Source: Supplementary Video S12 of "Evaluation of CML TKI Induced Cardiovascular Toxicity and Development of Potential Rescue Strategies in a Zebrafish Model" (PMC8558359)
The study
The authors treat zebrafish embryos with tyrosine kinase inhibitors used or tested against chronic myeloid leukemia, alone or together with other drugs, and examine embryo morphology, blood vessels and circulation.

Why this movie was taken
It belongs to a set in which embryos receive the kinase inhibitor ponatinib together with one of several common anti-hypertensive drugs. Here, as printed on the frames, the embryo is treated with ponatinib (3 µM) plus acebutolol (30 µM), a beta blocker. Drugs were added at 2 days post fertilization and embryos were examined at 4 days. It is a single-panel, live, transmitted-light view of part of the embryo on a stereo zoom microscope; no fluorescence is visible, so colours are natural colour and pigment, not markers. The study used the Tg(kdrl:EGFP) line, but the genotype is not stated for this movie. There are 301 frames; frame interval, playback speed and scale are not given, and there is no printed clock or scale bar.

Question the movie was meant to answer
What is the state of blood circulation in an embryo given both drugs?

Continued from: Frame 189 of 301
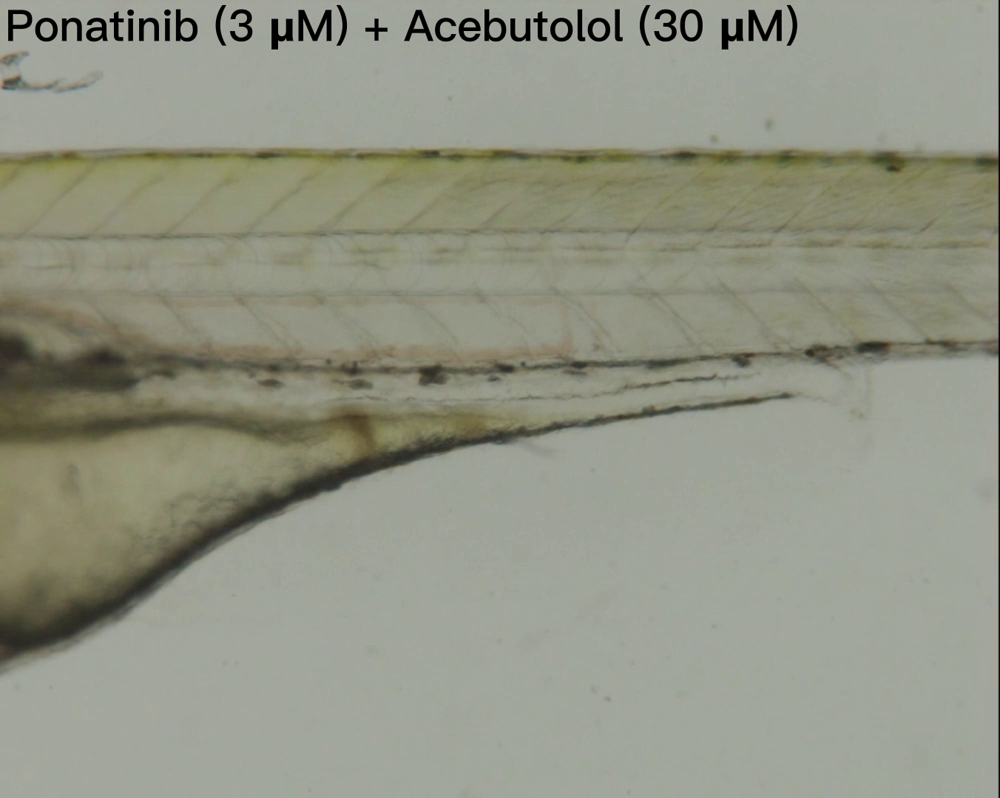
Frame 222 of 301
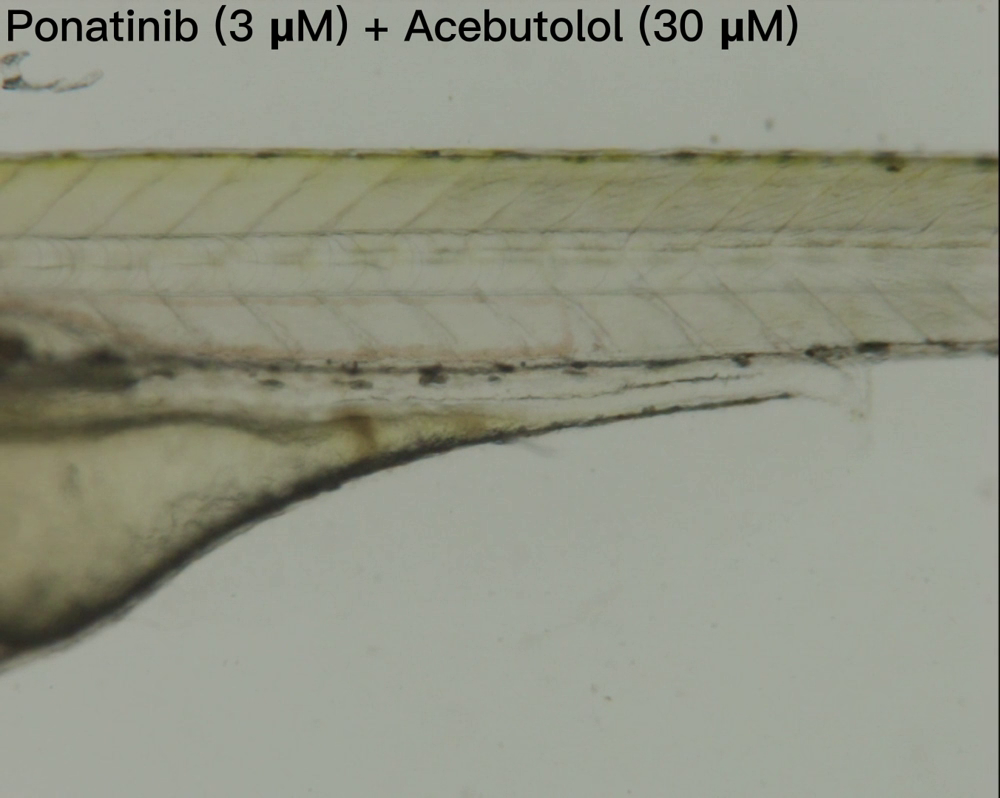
Red cells cross visibly from artery to vein: a denser group descends the lower half of the shunt ahead of the vent and joins the venous column within this interval. Meanwhile the aortic pattern advances tailward by nearly half a muscle block and the venous pattern moves headward by about a fifth. Blood is thus turning back here rather than going on to the tail, where no movement can be found.

The vein and its headward arc keep the same filling, so flow into and out of the loop stays balanced. Feeble cardiac output, a closed or narrowed distal aorta, or both could make this short route the easier one.

The gut bulge's headward flank has lifted again, while its lowest part lies farther tailward than at the start. That is probably a slow wave of motility moving toward the vent, without expelled contents.

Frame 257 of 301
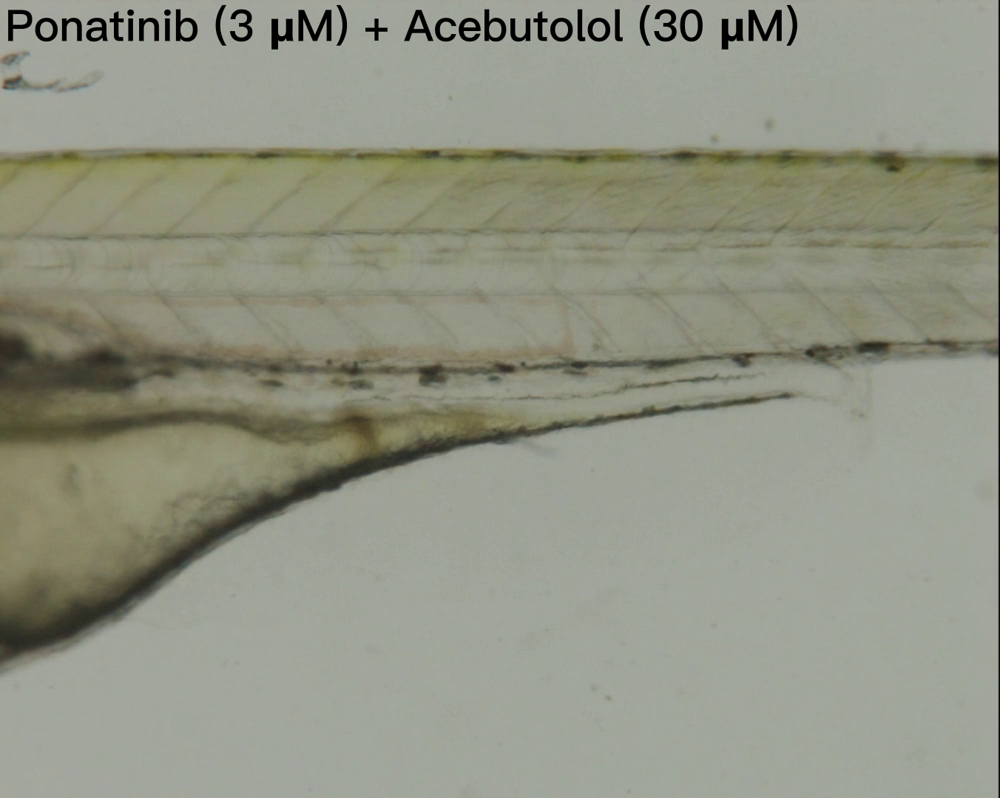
The short loop keeps carrying blood: cells advance about a third of a muscle block tailward in the aorta, descend the shunt and return headward in the vein by about a sixth. The shunt can be traced as a nearly continuous haemoglobin tint between the two, more upright than the slanting muscle-block boundaries beside it. Another group passes down its lower half, so the line is a working vessel rather than a boundary. Whether it is a remodelled intersegmental vessel or a direct fusion of aorta and vein cannot be told here.

The aorta and vein farther tailward show no moving cells. A second, fainter upright line just beyond the shunt shows no movement either, and may be a vessel holding standing cells.

The gut's lower wall lifts further on the headward flank of the bulge and sinks on the tailward flank, so the bulge is displaced toward the vent.

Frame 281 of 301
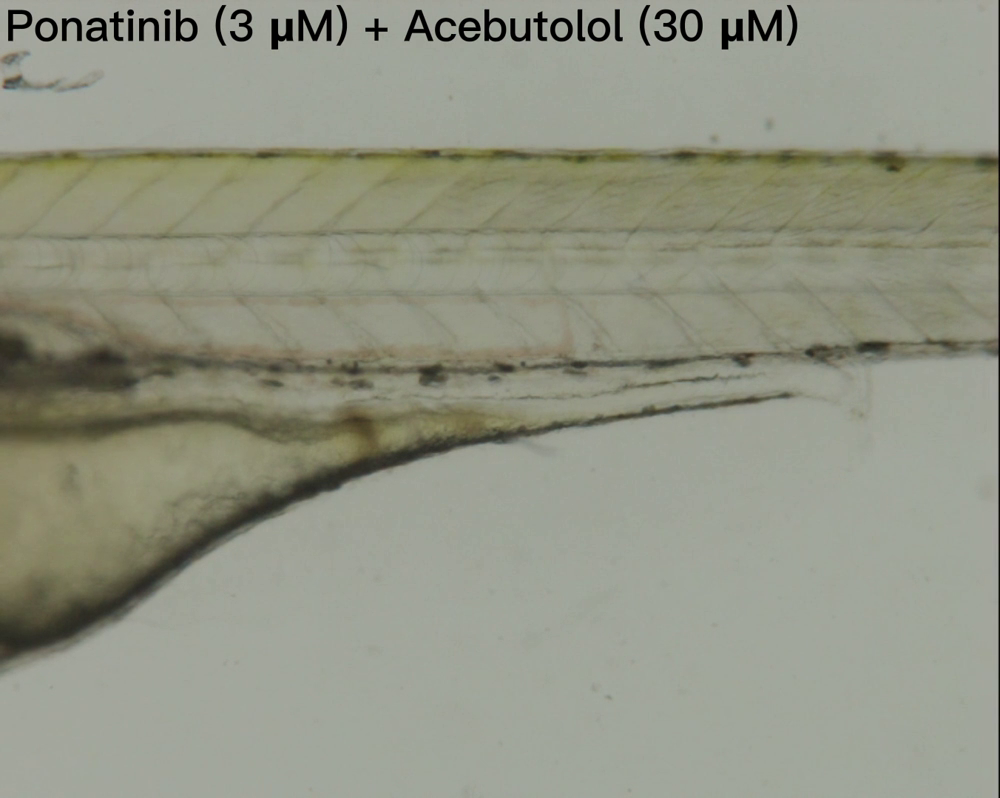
Circulation through the short loop continues without a clear change. Venous cells drift headward by about a tenth of a muscle block and aortic cells tailward by more than a quarter, and the shunt stays tinted between them. Its tint is slightly uneven because cells cross it in loose groups, with paler plasma between.

The red cells form a fairly even column in the vein, with denser and sparser stretches that keep moving together. The column advances without reversing, so pressure must still be driving it. That probably means the heart is beating, though weakly or with its pulse damped, because no regular beat appears in the aorta, vein or arc.

The gut bulge continues its slow displacement tailward, its headward flank lifting a little more, and the brown patch beside it is pulled very slightly along. The yolk and muscle blocks do not move.

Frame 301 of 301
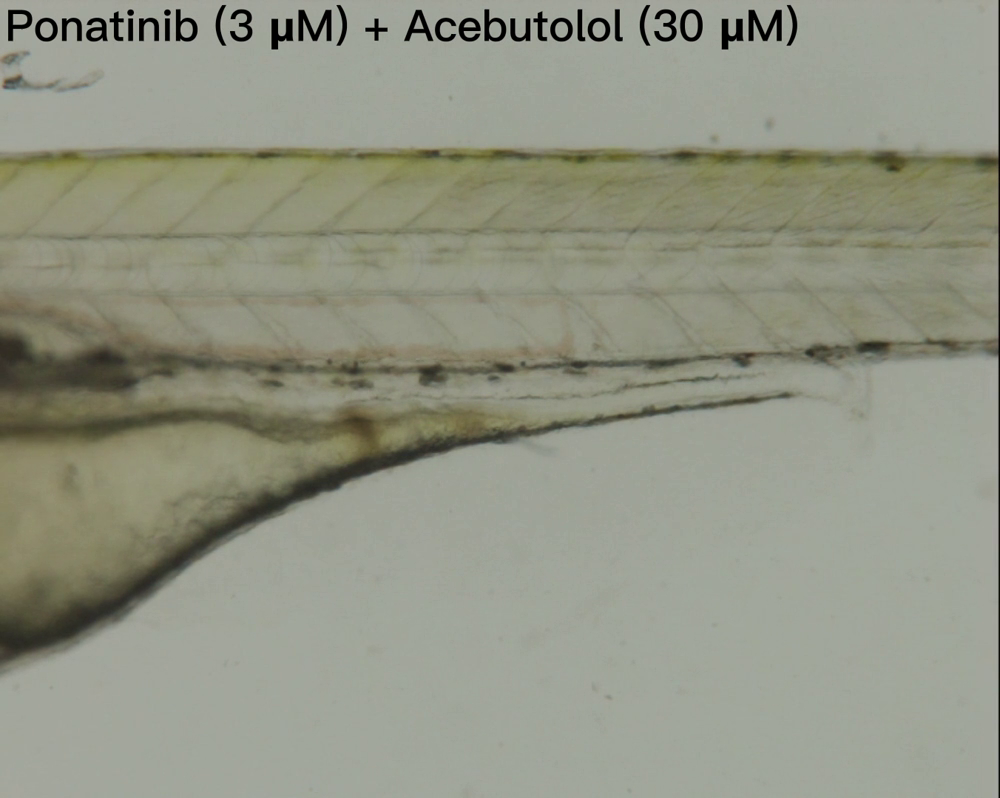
Blood is still circulating when the movie ends, but slowly and only through the front trunk. The venous column drifts headward by another eighth of a muscle block, and the aortic tint remains, although its motion is harder to measure in these last frames. Over the whole movie venous cells have travelled only about one and a half muscle blocks, against ten or more times that speed per frame in the solvent-treated embryo, if both were recorded alike.

Cells leave the aorta through the shunt ahead of the vent, and neither tailward vessel nor the intersegmental vessels show moving cells. Weak cardiac output, vessel injury by ponatinib, or both could explain this. Embryos given ponatinib with captopril or benazepril also show slow blood in a shortened vein, so acebutolol is not needed for the pattern.

The gut's bulge ends displaced tailward, with its headward flank lifted, so the gut has stayed motile while its blood supply was poor or uncertain.

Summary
In a 4-day zebrafish, the heart drives red cells tailward through the dorsal aorta beneath the notochord. They normally return through the posterior vein, with intersegmental vessels supplying the dorsal trunk. Here haemoglobin marks red cells without a label. Throughout frames 1 to 301, blood circulates slowly in a shortened loop. Red cells move tailward in the aorta at about one muscle block per 85 frames, turn down an upright shunt about three muscle blocks ahead of the vent, and return headward in the vein at about one block per 190 frames. Groups of cells can be followed down the shunt, for example between frames 200 and 225. The venous arc carries them on toward the heart.

The loop's reach and filling stay constant, with no stop or reversal and no regular beat that can be separated from noise. No moving cells are found in the tailward vessels or the intersegmental vessels. The trunk stays straight and its muscle blocks orderly. The gut moves slowly: its lower-wall bulge lifts on the headward flank and shifts tailward, early in the movie and again from about frame 160.

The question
The movie answers it: circulation persists under both drugs but is very slow and cut short. Opposite movement in aorta and vein, beside fixed pigment cells, excludes standing blood in the front trunk. The tail and dorsal trunk appear to receive few or no red cells, though very sparse cells could go unseen. In the solvent-treated embryo, venous cells move at least ten times farther per frame, and flow reaches the tail and some intersegmental vessels. The comparison of speed assumes equal frame rates. Embryos given ponatinib with captopril or benazepril also have slow blood in a shortened vein, and no moving cells could be detected in the embryo given ponatinib alone, although its focus is softer. Ponatinib is therefore the likelier main cause; in other zebrafish it slowed trunk flow from 1 ppm and stopped it at 2 ppm (PMC9570146), close to this dose. Acebutolol gives no evident rescue and no proven added harm, with one embryo per treatment. Heart rate remains unknown.

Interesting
First, the shunt (frames 1 to 301) returns aortic blood early. I am confident that it carries blood, less sure why: weak output, a closed tail aorta, or both. A fainter line just beyond it shows no movement and may hold standing cells. Angiography in kdrl:EGFP embryos, with high-speed imaging of labelled red cells, would test this.

Second, the intersegmental vessels show no moving cells here, yet several carry cells in the ponatinib-plus-captopril embryo despite its slow axial flow. Acebutolol might lower pressure below what these side branches need, or the embryos may simply differ. Counting perfused vessels and heart rate in many embryos, with single-drug groups, would decide.

Third, the gut keeps moving, its bulge displaced tailward by about a third of a muscle block. It resembles the weak tailward movements known in unfed 4-day larvae (PMC8821699), but one partial cycle is too little to be sure. Meanwhile the yolk is nearly twice as deep as in the solvent-treated embryo, which could mean poor yolk use or oedema. Longer recordings of the gut, with yolk area measured over days and lipid staining, would test both.

